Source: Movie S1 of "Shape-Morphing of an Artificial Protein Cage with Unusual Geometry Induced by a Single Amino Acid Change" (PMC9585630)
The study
TRAP is a bacterial protein whose 11 identical subunits form a ring. The authors give each subunit a single cysteine at position 33 (S33C), mix the rings with a gold(I) compound to assemble hollow cages, and examine the cages' structure and stability.

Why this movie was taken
To film individual cages before and after adding the reducing agent DTT. Purified cages, not cells, lie on mica in buffer and are imaged by high-speed atomic force microscopy. There is no fluorescent marker: the colour scale shows surface height, brighter being higher. Single panel, about 200 × 200 nm; scale bar 50 nm. The printed clock is time relative to DTT addition at 0 s, running from -20 s to 568 s; the stated imaging rate is 1 frame per second. The methods and file description give 1 mM DTT, while the main text says 10 mM.

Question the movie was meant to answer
Does DTT affect the cages, and if so how and over what time?

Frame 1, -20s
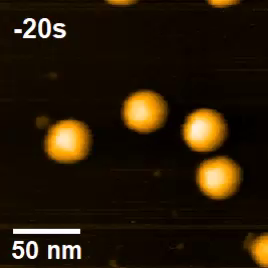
TRAP cages are hollow shells in which rings of 11 identical subunits are the building blocks. Each subunit of this S33C variant has one cysteine facing neighbouring rings. In the related K35C cage, other work showed that single gold(I) ions bridge cysteine sulphurs on adjacent rings (S–Au–S), with 24 rings forming a shell about 22 nm across. Here the bonding is presumably similar, but neither ring number nor gold can be seen at this resolution.

Many such bridges acting together should make the shell robust, yet each can be exchanged by a competing thiol. DTT carries two thiols, so it could pull gold from the cysteines. The experiment tests whether that opens the cages, and whether they fail gradually or abruptly.

At 20 s before DTT, the cages are intact: four complete ones, plus others cut by the field edges, stand as tall, rounded domes of similar size and height, with no gap or collapse evident. They look about 33 nm wide, probably because the probe tip broadens them. The cages adhere separately to the mica, even the close pair. A few much lower specks, including one beside the leftmost cage, may be loose rings or fragments, but their identity is unproven. This is the baseline against which any loss of height will count.

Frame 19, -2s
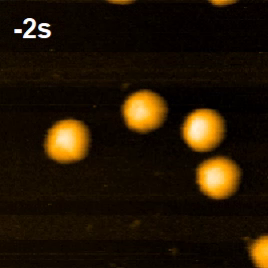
Before DTT arrives, the TRAP cages hold their shape and their grip on the mica. All four complete cages keep the same positions, domed outline and height over 18 s, although the tip has scanned each about once per second. Tapping alone therefore does not break or dislodge them on this timescale, as expected if many inter-ring bridges share the load. This short control does not exclude slow mechanical fatigue over the following minutes.

The low speck beside the leftmost cage behaves differently: it shifts by roughly 10–15 nm around -11 s, is back near its starting place at -8 s, and is gone by -5 s. It was probably a weakly adsorbed protein fragment that diffused or was swept away by the tip, rather than part of the cage, which shows no matching loss. The faint background bands in the last seconds span whole scan lines, so they reflect height-baseline instability rather than released protein.

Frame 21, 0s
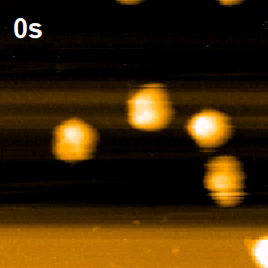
DTT enters the buffer at this moment, and the TRAP cages ride out the disturbance: all four complete cages are still present, separate and tall, as are the parts of the cages cut by the field edges. None has lost material to the surrounding mica in any way that can be seen.

Their lopsided, jagged outlines are not yet evidence of gold–thiol exchange. One second earlier the cages were round, and now the mica baseline itself jumps along whole scan lines while neighbouring cages shift together by about 5 nm, a shift that shrinks toward the end of the scan. The added liquid probably jolted the cantilever and stage, distorting the image line by line, so apparent heights in this frame cannot be compared with the baseline.

DTT still has to mix down to the surface and compete for many bridges per cage. Whether any bridges have already been cut cannot be seen; a real chemical effect should persist once the scan settles.

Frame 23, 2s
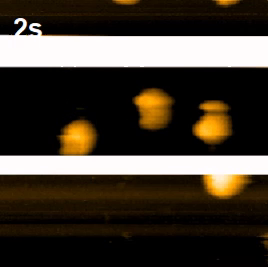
The TRAP cages are still standing two seconds into DTT exposure, with no sign that any has opened. All four are found at essentially their old places, the leftmost and the lowest partly hidden where the height signal saturates, and the cages at the field edges also remain.

The cut-off and notched outlines are not missing rings. The third cage loses most of its upper part at 1 s yet shows a cap there at 2 s, and the leftmost cage's deep notch at 1 s is gone a second later. A shell would hardly lose and regain pieces so quickly; the tip is probably losing and regaining contact after the injection. Three cages look dimmer, but the mica around them has dropped below the displayed range, while the visible part of the lowest cage is still bright.

Early gold–thiol exchange may have begun invisibly. DTT delivery depends on mixing, since diffusion alone would need roughly ten seconds to cross 0.1 mm.

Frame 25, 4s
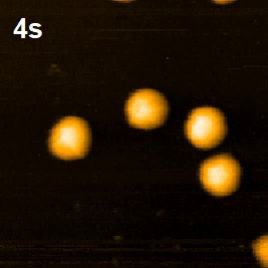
The TRAP cages remain closed and upright four seconds after DTT addition. All four complete cages are again tall, rounded domes about 32 nm wide, close to their baseline width, and they stay this way over two successive scans. The cut-off outlines at 0–2 s therefore came from the injection disturbing the scan, as suspected, and not from lost rings. The cages also sit about 5 nm to one side of their places at 2 s, but they moved together, so this is stage drift or the scan recovering, not cages sliding on the mica.

Any gold–thiol exchange so far has not cost a shell its overall form. Either little DTT has reached the surface, or the remaining inter-ring bridges and protein contacts still carry the load; the height map cannot distinguish these. Low specks on the mica change position between scans, so they are probably loosely held protein or debris, and since similar specks preceded DTT, they are not evidence of ring release.

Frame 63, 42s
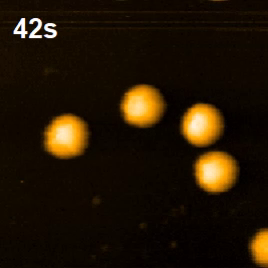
The TRAP cages stay closed through the first 42 s of DTT exposure. All four complete cages keep a smooth domed outline about 32–33 nm wide, with no notch, lasting drop in height or visible loss of a ring. They move by only about 3 nm, all together, which is stage drift; each cage keeps its hold on the mica.

This lag weakens the idea that DTT breaks the shell as soon as it arrives, but does not rule it out. Diffusion alone would carry DTT only about 0.2 mm in this time, so the local concentration depends on unseen mixing. If DTT is already at the cages, gold–thiol exchange is probably either slow or has cut too few bridges to free a ring, since each ring should be held by several neighbours.

The low specks keep shifting on the mica without clustering around any cage, so they still give no sign of released rings.

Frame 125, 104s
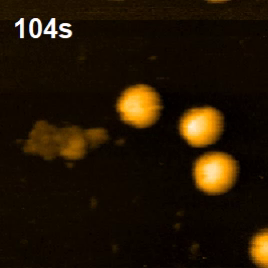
The leftmost TRAP cage has come apart, the first loss of a shell in this movie. It weakens first: between about 45 and 90 s its peak sinks by roughly a tenth in displayed height, while the other three change by no more than about 3%. From 92 s it is notched on one side, with streaks along the tip's scan direction. At 101 s it is still a dome; between 101 and 103 s it falls to a low, lumpy patch, about 65 nm long at 104 s, with small pieces beside it. The lumps are probably rings or clusters of rings, though no ring is resolved.

Slow sinking and then failure within two scans suggest a threshold: DTT probably strips gold bridges one by one while the others hold the shell, until too few remain and the rings separate. The streaks imply that the tip dragged on loosened protein, so tapping may have triggered the collapse and spread the pieces. Tapping alone is a less likely cause, because a companion film of these cages with no DTT addition marked shows two domes keeping their shape through 181 s of scanning, though its tapping force may differ.

The other three cages remain tall under the same scanning, so cages fail individually, perhaps by chance in which bridges are lost.

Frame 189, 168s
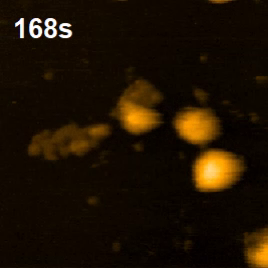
The TRAP cages now lose their sides in sudden, local steps. From about 106 s the third cage slopes on the side facing away from the lowest cage. A raised piece appears nearby at 109 s, sometimes joined to it by a thin strand, so it is probably a ring cluster coming off that side. Within one scan, at 119 s, the side drops to a low shoulder. The rest stays up, presumably on surviving gold bridges, but by 168 s it is a mound at about 60% of its first displayed height.

The second cage stays tall to about 131 s, sinks by about a fifth over the next half-minute, and at 163–164 s half of it falls to a low patch. That form persists in every scan to 168 s, so this is a partly opened shell. As in the leftmost cage, a block of rings lets go at once after slower weakening; what differs is whether the whole shell or only one side goes. The edge cage also has a low shoulder; the lowest remains tall, though skewed.

Debris of the leftmost cage stays together as a lumpy patch, so its pieces probably stick to the mica or remain partly bridged. Streaked edges on all cages from about 128 s suggest tip drag or poor tracking, so tapping may help removal.

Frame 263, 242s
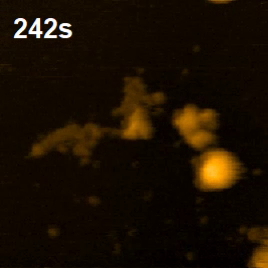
The TRAP shells are now being dismantled over minutes. The third cage, still one lowered mound at 168 s, has a low wedge spreading from one side by 180 s and has rearranged by 205–217 s into about three touching lobes, each some 15 nm wide. These stay together to 242 s and stand above the flattened debris, so they are probably small ring clusters held by surviving gold bridges or by sticking to each other and the mica.

The second cage's taller half sinks to a narrow ridge. The rounded piece about 12 nm wide beside it could be a single ring, broadened by the tip.

The leftmost cage's debris keeps reshaping, and a thin strand now reaches the second cage's remains, perhaps drawn out by the tip. By 217 s this debris has lost about half of the volume it showed at 104 s, so some of its rings have probably left the mica. The edge cage's shoulder is separating.

Only the lowest complete cage remains a closed-looking dome, and it is changing too: its peak sinks by about a sixth between 150 and 242 s. Bridge loss may be slackening this shell before any side visibly opens, as the leftmost cage also sank before it fell.

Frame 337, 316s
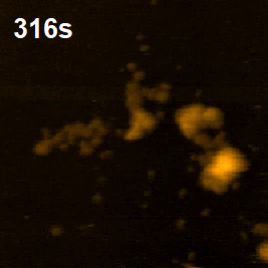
The last complete TRAP cage visibly opens about five minutes into DTT exposure. Its dome has been sinking and narrowing: by 291 s its peak is nearly a quarter below its pre-DTT displayed height, and its width at half height has gone from about 26 to 23 nm. A low shoulder then shows on one side at 299–304 s, and by 316 s the cage is a narrowed ridge above a lower shelf. Like the second and third cages, it loses one side first, probably because enough gold bridges were cut there to free neighbouring rings while the rest held. Its long survival fits chance differences in bridge loss, though prolonged tapping could contribute.

The third cage's remnant is still being taken apart: its lobe nearest the last cage flattens by 267 s, and a gap about 11 nm wide opens by 279 s and persists. That is wider than a ring's pore or the roughly 4 nm holes of the related cage (PMC8512669), so it is probably a space between clusters.

The second cage's flat debris thins into a beaded strand, and its link to the leftmost debris has parted. The edge cage's shoulder now stands apart, suggesting the connections within the debris are also weakening.

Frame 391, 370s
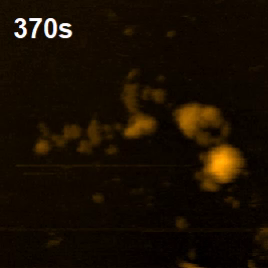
The cages' remains are loosening into smaller pieces at very unequal rates. The leftmost cage's patch, still mostly continuous at 316 s, is by 370 s a loose row of spots, many about 10–12 nm wide. That would fit single rings (about 8 nm in other work) broadened by the tip, so DTT has probably cut most of the bridges here, with adhesion to mica slowing dispersal. The edge cage's visible flank also falls to low fragments between about 326 and 350 s while the field stays still; the rest of that cage lies out of view.

The last cage's shelf shrinks to a low piece barely attached at its foot. Its main body changes from an oblong ridge to a rounder one but does not recover: it stays about 20 nm wide at half height, against 26 nm before DTT, and its peak holds near three quarters of the starting displayed height. This shell has lost part of one side, and the rest may have rearranged, with enough bridges left to keep its height for now.

The third cage's upper lobes barely change; only small pieces around its persistent gap shift, perhaps nudged by the tip. Its remaining cluster must still be well held, by surviving bridges or adhesion.

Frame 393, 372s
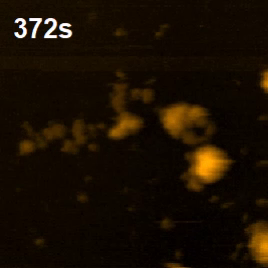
The cages and their remains barely change in these two seconds, so bridge loss is slow compared with single scans. The last cage keeps its raised dome with the low piece at its foot, the third cage's remnant keeps its lobes and gap, and the loose row from the leftmost cage holds its order. All of these move about 10–12 nm together, so the scan area shifted; the protein did not slide.

The shift brings two tall objects into view at the field edge. These are probably cages or large remnants that keep much of their height after six minutes in DTT, reinforcing the wide spread in lifetimes. The lower one lies just beyond the low fragments seen at 370 s, so it is most likely the main body of the edge cage I have been following. Its near flank had come down, but its bulk, hidden until now, still stands: another shell opened from one side rather than collapsed.

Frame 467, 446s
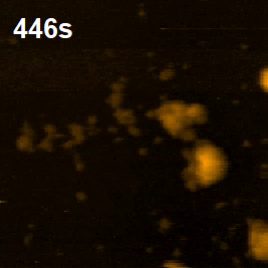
The cage remnants are losing their raised parts, in steps rather than steadily. The second cage's surviving ridge still stands at 384 s, is a low patch by 397 s, holds together to 434 s and has split into separate small pieces by 446 s. This probably reflects bridges failing until the cluster collapses, then the flattened rings parting as more gold is stripped or the tip nudges them.

The third cage's low arm around its gap breaks: its outer piece parts by about 384–409 s and the lower arm shortens by 446 s, turning the gap into an open notch. The upper lobes stay joined, so their connections outlast those of the arm.

The last cage keeps a raised core about 20 nm wide at half height, but the core steps down between about 374 and 400 s, from roughly three quarters to under two thirds of its pre-DTT displayed height, and then holds to 446 s. A low flank spreads along its already opened side, so rings have probably slumped from the core. The third cage's upper lobes dim much less, so this is not a change of height scale. The leftmost debris separates into clumps, and specks appear nearby; these may be released rings, though their origin cannot be traced.

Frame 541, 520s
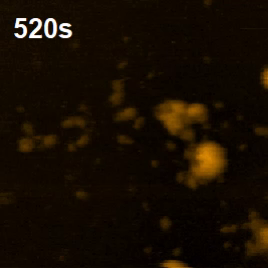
The lower cage at the field edge now comes apart, about eight minutes into DTT. It is a tall block at 446 s, has a low shoulder by 483 s, and between about 483 and 500 s its visible part drops to around half its height, leaving a lumpy, lower mound with pieces beside it. This loss happens in place, without a field shift, so it is real: bridge loss probably reached the failure point later here than in its neighbours.

The last cage's core keeps sinking in steps, at about 470–483 s and again near 508 s, and by 520 s stands at little more than half its pre-DTT displayed height. Its width at half height stays about 19–20 nm, so the core is lowering more than it narrows, probably as rings leave or the shell sags. Its low flank rearranges at the foot.

The third cage's arm reaches toward the last cage from 458 to about 500 s, then shortens, while its upper lobes remain joined. The older debris breaks into separate spots, many near ring size, and a piece above the third remnant disappears after about 476 s, probably desorbed or swept off by the tip.

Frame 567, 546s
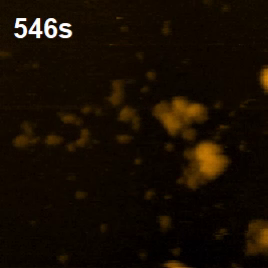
The last complete cage is giving up more of its opened side, and what stands is lower. Its low flank, confined mostly to the foot at 520 s, reaches further up the side from about 529 s and stays there to 546 s. Rings there have probably lost enough gold bridges to slump outward onto the mica. Over the same interval the core sinks by a further tenth or so, to about half its pre-DTT displayed height. It is still the highest part of this remnant; its new angular outline in the latest scan may be a further loosening or only tip tracking.

The third cage's remnant stays together, but its upper lobes shift against one another and appear as several distinct lobes by 546 s. This suggests loosely linked ring clusters rather than a rigid piece of shell. The lower edge cage's visible mound loses its upper projection and becomes more compact.

The oldest debris largely keeps its order, so adhesion probably holds it. Smaller specks, many near ring size, come and go between scans, consistent with released rings moving over or leaving the mica, though their source cannot be traced.

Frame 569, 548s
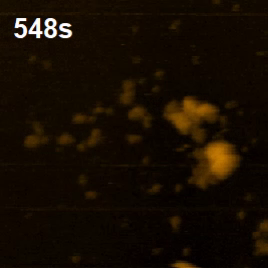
The cages lose no further shell in these two seconds, so bridge loss remains slow compared with single scans. The last cage's core is still tall and is rounded again, with its low flank unchanged, so the angular outline I noted at 546 s was tip tracking and not further loosening. The third cage's lobes stay joined, and its lowest piece changes from a nearly separate spot to one touching the cluster. That small shift fits a loosely tethered ring or ring group, though tip nudging could do the same.

Large remnants and old debris move together by about 8 nm in the final second, so the scan area shifted. This carries the upper edge cage and the tall part of the lower edge mound out of view; neither has been shown to collapse. Several small specks do move relative to their neighbours or change shape from scan to scan, as weakly adsorbed rings or fragments would, while the larger clusters hold to the mica.

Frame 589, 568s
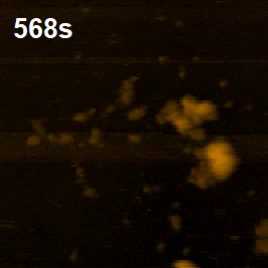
The TRAP cages end the movie in different stages of disassembly. Over the last 20 s, the weakest links move most: a small piece among the second cage's debris repeatedly changes place and shape while the larger clumps around it stay put, and another clump loses its tail by about 561 s. Ring-sized or smaller fragments are probably tethered loosely or hopping on the mica, perhaps nudged by the tip.

The third cage's remnant loosens further. From about 561 s its outer lobe spreads roughly 5 nm and the cleft beside it deepens, though the lobes still touch. The last cage barely changes in these seconds, but its core is now only about half its pre-DTT displayed height.

Of four complete cages, two are now scattered low pieces, one a lobed cluster and one a partly opened, lowered shell. The leftmost debris keeps only about an eighth of the volume it showed just after collapse, so most of its rings have probably left the mica. This fits DTT removing gold bridges over minutes, with each cage failing at its own time. A companion film with no DTT addition marked shows two cages unchanged for 181 s, by which time three of four had failed here. Tip damage alone is therefore unlikely, though tapping may help pull weakened shells apart.

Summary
TRAP cages are shells of 11-subunit protein rings, presumably joined through gold(I) bridges between cysteines, as in the related K35C cage (PMC8512669). Many bridges share the load, so a shell should survive losing some, but DTT's thiols can compete for the gold.

Before DTT (-20 to -2 s), four complete cages stood as tall domes. They kept this form after the injection disturbance (0–2 s) and through 42 s. The leftmost sank by about a tenth from 45 to 90 s, then collapsed at 101–103 s. The third dropped one side at 119 s and became a lobed cluster by about 205–217 s. The second sank from about 131 s, lost half its dome at 163–164 s and its last ridge by 397 s. The fourth sank from about 150 s, opened on one side at 299–316 s, and by 568 s kept a core about half its original displayed height. Debris broke into pieces near ring size, and most of the leftmost cage's material left the mica. Probably, bridges are lost gradually, weakening a shell until local groups of rings let go at once.

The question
Largely answered. Cages are intact at -20 and 4 s, and all four have opened or collapsed by 316 s. At 568 s, two are scattered pieces, one is a cluster and one is partly open and lowered. DTT exposure is therefore followed by disassembly over minutes, with no visible failure for about 90 s and each cage failing at its own time (compare 4, 103, 164, 242, 446 and 568 s).

The control in this movie lasts only about 20 s. A companion film with no DTT addition marked shows two cages keeping outline and displayed height to within about 5% over 181 s of scanning; by then three of the four cages here had failed. In other work, reducing agents break the related cage apart (PMC8512669). Scanning alone is thus an unlikely cause, but tapping force may differ and may speed the fall of weakened shells. The movie does not show gold removal or resolve rings. The conflicting DTT concentrations and unknown mixing prevent a rate constant.

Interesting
1. Identical-looking cages fail minutes apart, as a whole or from one side. This could mean random bridge loss, or hidden differences in assembly or surface contact. The spread is clear, the cause uncertain. Test: time many cages across DTT doses and tapping forces, with equally long scans lacking DTT.

2. Cages sink before they open. The leftmost loses about a tenth of its displayed height before collapse; the last loses about a sixth by 242 s and nearly a quarter by 291 s, before its side opens. The early loss in one cage while its neighbours hold steady argues against a drifting height scale. Bridge loss may soften a shell, which the tip then presses down, or rings may leave unseen. Confidence in the sinking is fairly high, in its cause low. Test: measure calibrated height and stiffness of single cages during DTT exposure, alongside a rigid height standard.

3. Multi-ring clusters persist while other debris separates into near-ring-sized spots and leaves the surface; the third cage's lobes still touch at 568 s. Clusters may be disassembly intermediates, or merely stuck to mica. Persistence is clear, the explanation moderately uncertain. Test: follow disassembly in solution by mass photometry or native mass spectrometry, and repeat AFM on a less adhesive surface.

